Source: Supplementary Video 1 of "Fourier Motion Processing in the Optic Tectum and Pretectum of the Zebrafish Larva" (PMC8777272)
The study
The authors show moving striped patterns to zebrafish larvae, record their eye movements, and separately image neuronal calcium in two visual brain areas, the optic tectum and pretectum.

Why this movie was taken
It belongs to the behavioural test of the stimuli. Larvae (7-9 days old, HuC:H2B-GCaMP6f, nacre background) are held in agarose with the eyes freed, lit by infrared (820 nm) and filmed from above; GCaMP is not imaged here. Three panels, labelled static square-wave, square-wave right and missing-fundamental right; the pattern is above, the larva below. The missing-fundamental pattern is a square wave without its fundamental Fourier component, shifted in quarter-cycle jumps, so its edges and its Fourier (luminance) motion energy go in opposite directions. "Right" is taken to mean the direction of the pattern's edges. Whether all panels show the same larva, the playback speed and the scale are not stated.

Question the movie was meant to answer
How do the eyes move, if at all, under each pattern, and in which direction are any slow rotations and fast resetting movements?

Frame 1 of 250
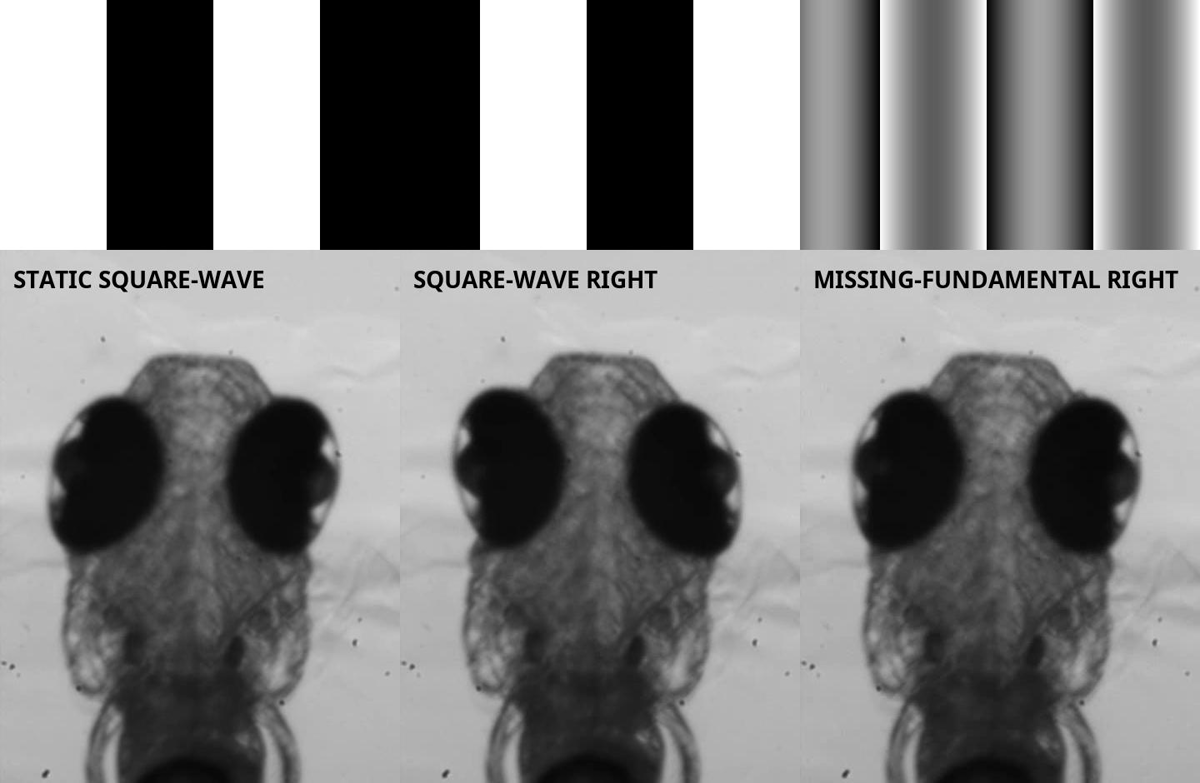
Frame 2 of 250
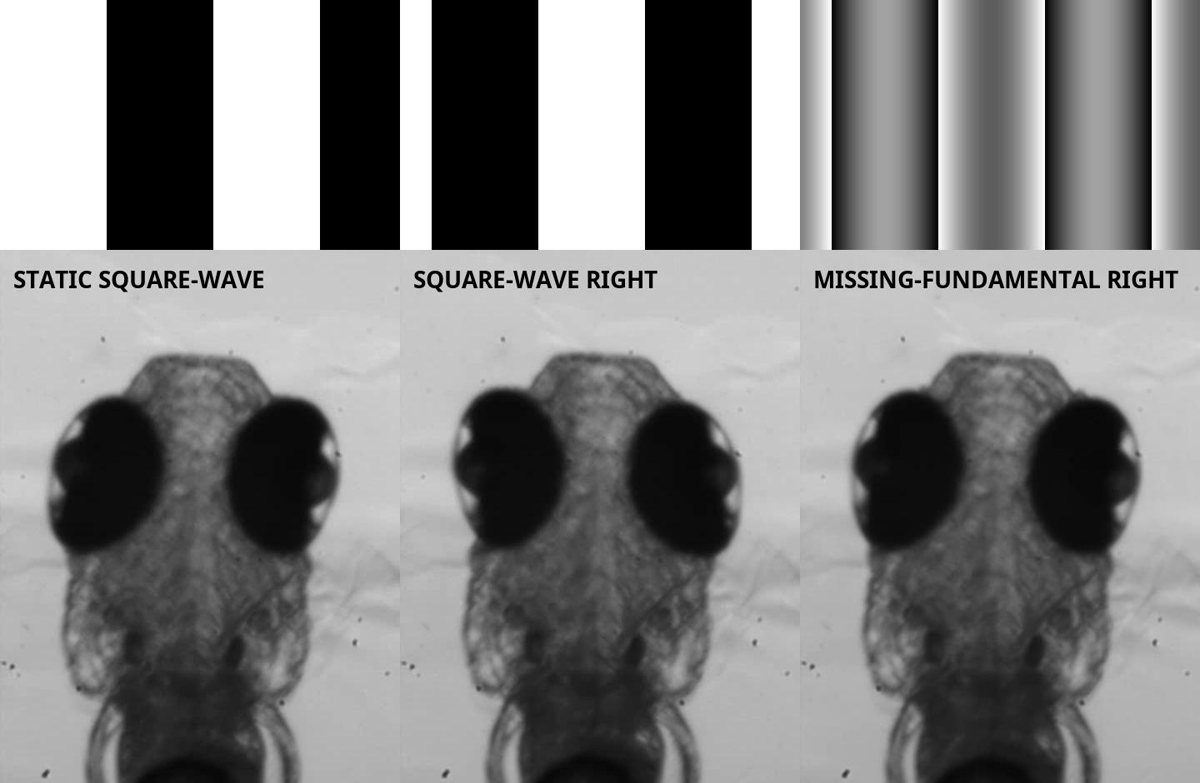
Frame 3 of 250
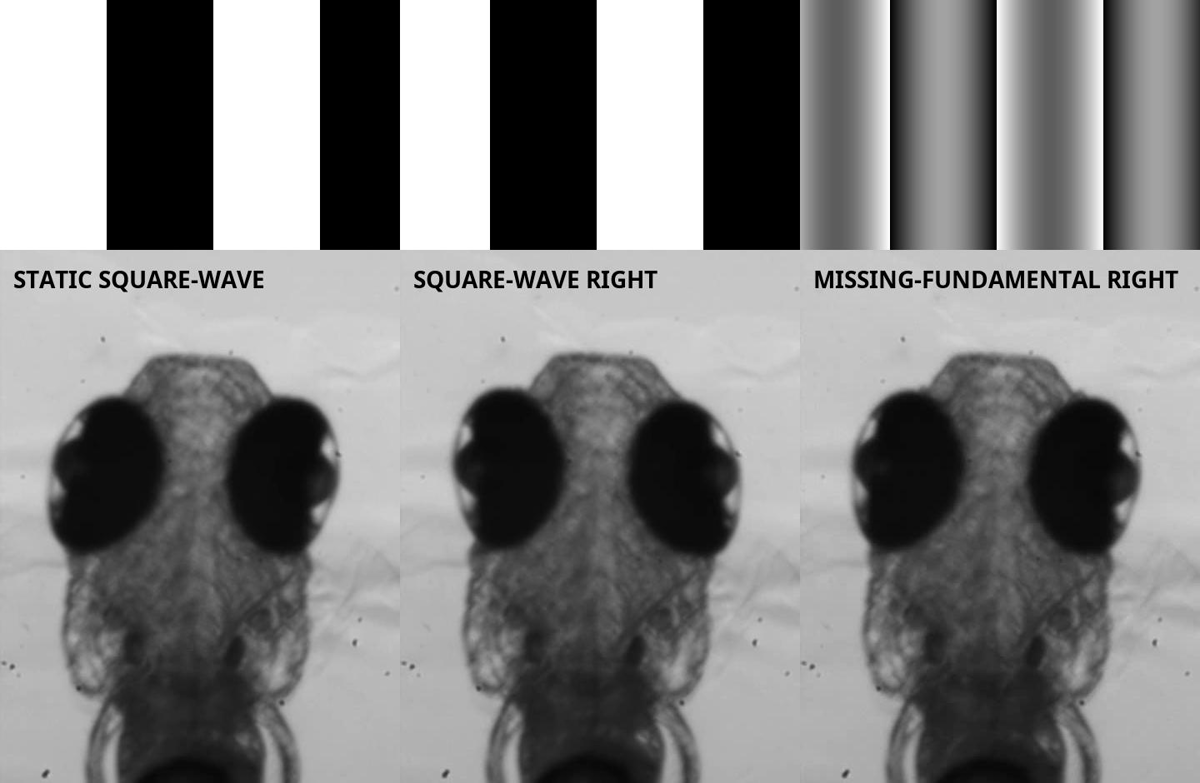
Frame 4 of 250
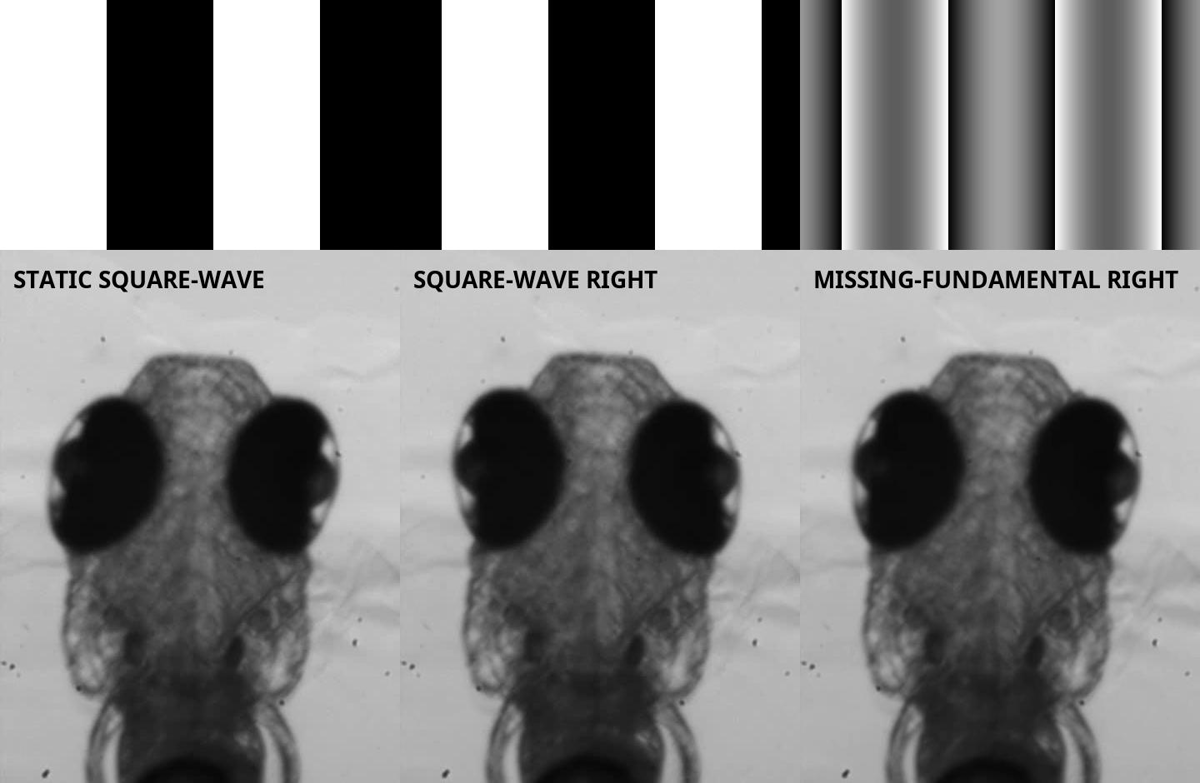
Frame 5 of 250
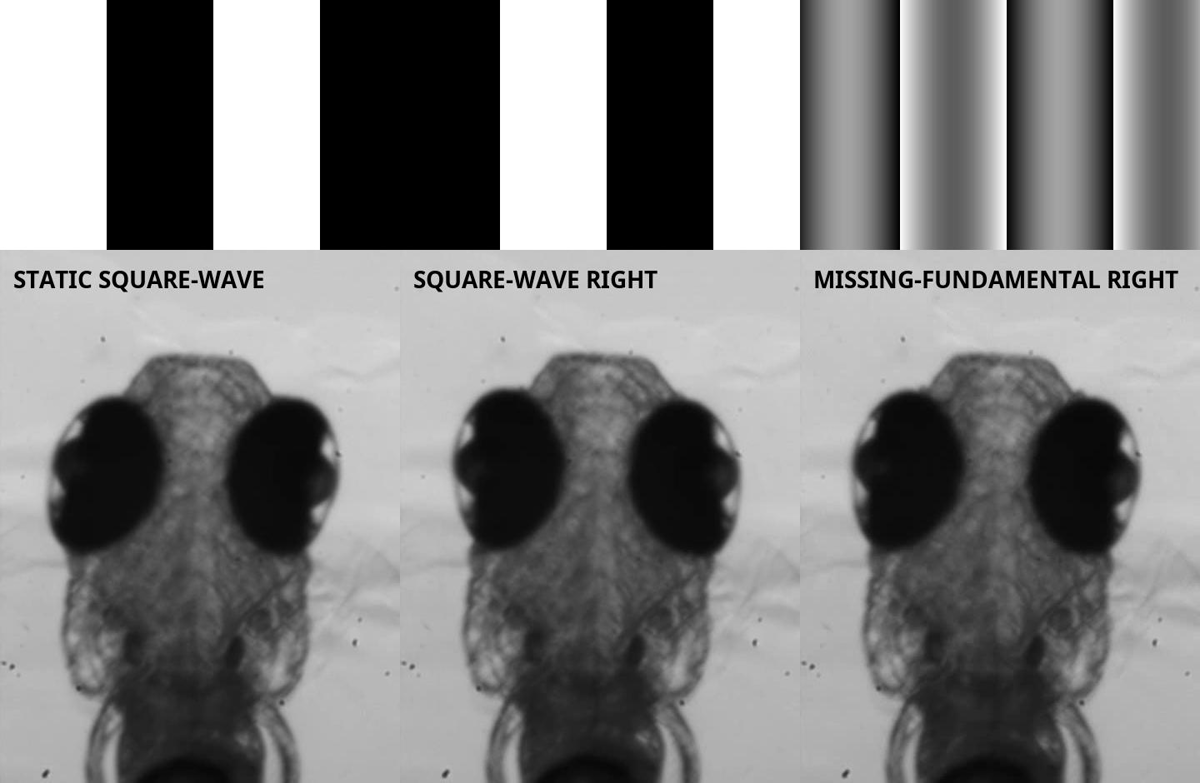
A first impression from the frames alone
Saccades recur about every 30 frames whether the eyes drift far, drift little or hold still, which suggests a clock more than an eccentricity threshold. Seen and recorded in the notes: fast movements occur at 12, 44, 77-78, 106 and 135 (static), at 34, 62-63, 92-93 and 122 (square wave), and at 12, 43, 83, 111 and 134 (missing-fundamental). Most intervals are 28-33 frames, with missing-fundamental intervals more variable (23-40). Slow phases before a reset cover more than 20 degrees in the left eye under the square wave, about 10 degrees under missing-fundamental, and almost nothing in the static panel. A pure eccentricity trigger predicts much longer intervals for the slower drift. Square-wave resets start from a constant posture, but the slow phase has nearly stopped by then, so a timer would give the same posture. Established: a hindbrain population paces spontaneous gaze alternation in larval zebrafish. Inference: the same pacemaker may time optokinetic resets, with visual motion setting mainly their direction. This weakens the set-eccentricity idea in the summary.

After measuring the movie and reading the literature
Eye resets look clocked, but no shared clock
In this clip of one fish larva the eyes flick about every 30 frames on average whether they drift far, a little or hardly at all, but early flicks come with body jerks and the paper's own example traces show the interval changing about twofold with the moving pattern.

What is missing comes first: this is one larva, with no neuronal recording and no range of speeds, so no mechanism is tested here.

A zebrafish larva watching moving stripes turns its eyes slowly, then flicks them back. With still stripes it holds its gaze and flicks from side to side. The first reader saw flicks about every 30 frames in all three panels and proposed a clock rather than an eccentricity trigger.

All 14 listed events are real. I tracked both eyes through 250 frames and found 24 flicks. Mean intervals are 31.4 frames static, 29.4 square wave and 29.4 missing-fundamental, although the left eye travels 1-2.5, 19-26 and 6-9 degrees in undisturbed slow phases. But only 10 of 21 intervals lie in 28-33, and the list stops where the regular stretch ends: later intervals run from 7 to 62 frames. One static flick is mostly a left-eye movement; without it the static mean rises to 36.7.

Some irregularity has a visible companion. The body jerks at 3 of 24 flicks, and these end the three shortest intervals. Setting them aside restores a tidier picture, with coefficients of variation of 0.07-0.21, but that cut is after the fact.

The negative half of the interpretation holds for this larva. One fixed eye angle cannot trigger all flicks: static ones follow almost no drift, and missing-fundamental resets start at widely different positions. There, elapsed time also predicts resets slightly better than position, in favour of a timer; in the square-wave panel the two cannot be told apart.

The positive half, a common clock, is not established. Seven intervals per panel would miss a ratio of 0.73 about three times in four. Figure 1B, with a time bar, shows regular trains at different periods: about 7.7 s for moving square wave, 5.6 s for missing-fundamental, 12.4 s for the third harmonic. The difference survives reading error. These are single example traces, and the caption does not say whether they share a larva. The result is close to the reader's own refuting condition.

My best account, inferred, is a noisy internal build-up to threshold, influenced by vision, eye position and body movement. Such neurons are known for spontaneous saccades, and their part in fast phases was left open (PMC8260785); a saccade pacemaker is also published (PMC5608914).

One oddity is unresolved: static and missing-fundamental flicks coincide within a frame at four of eight events, including a shared jerk. It was noticed afterwards.

The paper plots the traces, but I found no interval analysis. Many resets from one larva across speeds would settle it.

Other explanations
A. One fixed-period pacemaker shared by spontaneous and optokinetic saccades, motion setting direction (reader's view), with body jerks resetting it. For: similar means in 3 of 3 panels, time beating position under missing-fundamental, low CV once jerks are set aside. Against: square intervals of 38 and 40 and missing-fundamental 23 to 40 with no jerk; 62-frame interval after the static jerk; Fig. 1B mean intervals of 5.6-12.4 s. About 18%; Fig. 1B may mix larvae, so not excluded.
B. Fixed orbital-position trigger. For: 7 of 8 square resets start at 20-24 deg in the left eye; in Fig. 1B the 3rd harmonic sweeps further than the missing-fundamental and takes longer. Against: static saccades follow almost no drift; missing-fundamental starts vary widely; square 240 starts at -15 deg. About 5% as the only rule.
C. Swim-like body movement triggers early saccades. 3 of 24 events, exactly those ending the three shortest intervals. Likely as an added cause; it does not explain the 25, 38 and 40 frame square intervals, whose saccades are jerk-free. That the jerks are swims is inferred.
D. Common disturbance. Static and missing-fundamental saccades fall within one frame at 4 of 8 events, and both larva recordings jerk at 141-144. Circular shift: none of 249 matched; shuffled intervals p=0.004. Post hoc, one of three panel pairs; the other two pairs 0 of 8. Eye directions opposite. Chance or a schedule-locked event, about 10%, unresolved.
E. Repeated frames or one video reused: no repeats and different eye traces.

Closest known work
Nearest: PMC8260785 (opened). Spontaneous saccades of larval zebrafish in the dark are timed by ramp-to-threshold hindbrain activity, mean fixation about 12-13 s; it names the role in fast phases as an open question. Same: internal timing without drift. Left as new: comparison with optokinetic resets in one larva.
PMC5608914 (opened): self-oscillating hindbrain population, period 19.9+/-4.8 s, called a saccade pacemaker, entrained by light; tail bouts coordinated with saccades. Phototaxis, not optokinetic.
PMC7618497 (opened): optokinetic fast phases and spontaneous conjugate saccades share a velocity main sequence and some saccades couple to swims; kinematics, not intervals.
PMC13091498 (opened): introduction says the quick phase comes once maximum excursion is reached, the view challenged here.
PMC6910917 (opened): correlates quick-phase frequency with slow-phase velocity, though its measure is a direction difference.
PMC8209155 (opened): binocular coding of optokinetic saccades; no interval analysis in the passages read.
Waddington and Harris 2013 on human quick-phase intervals appears only as a reference in PMC6910917; not read.

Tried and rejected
Repeated or spliced frames: none. Brightness correlations between panels (0.5, -0.6), to test simultaneous recording: uninformative. Kruskal test across panels p=0.98, low power. Time v position in the square panel: inseparable. Correlation of interval with drift (rho 0.75-0.99 in moving panels): trivial, longer slow phases travel further. Snout-step measure for jerks: it also rises at ordinary saccades because the eyes enter the crop, so the body region alone was used. Real time: file not available; the drawn grating is not a trustworthy clock.

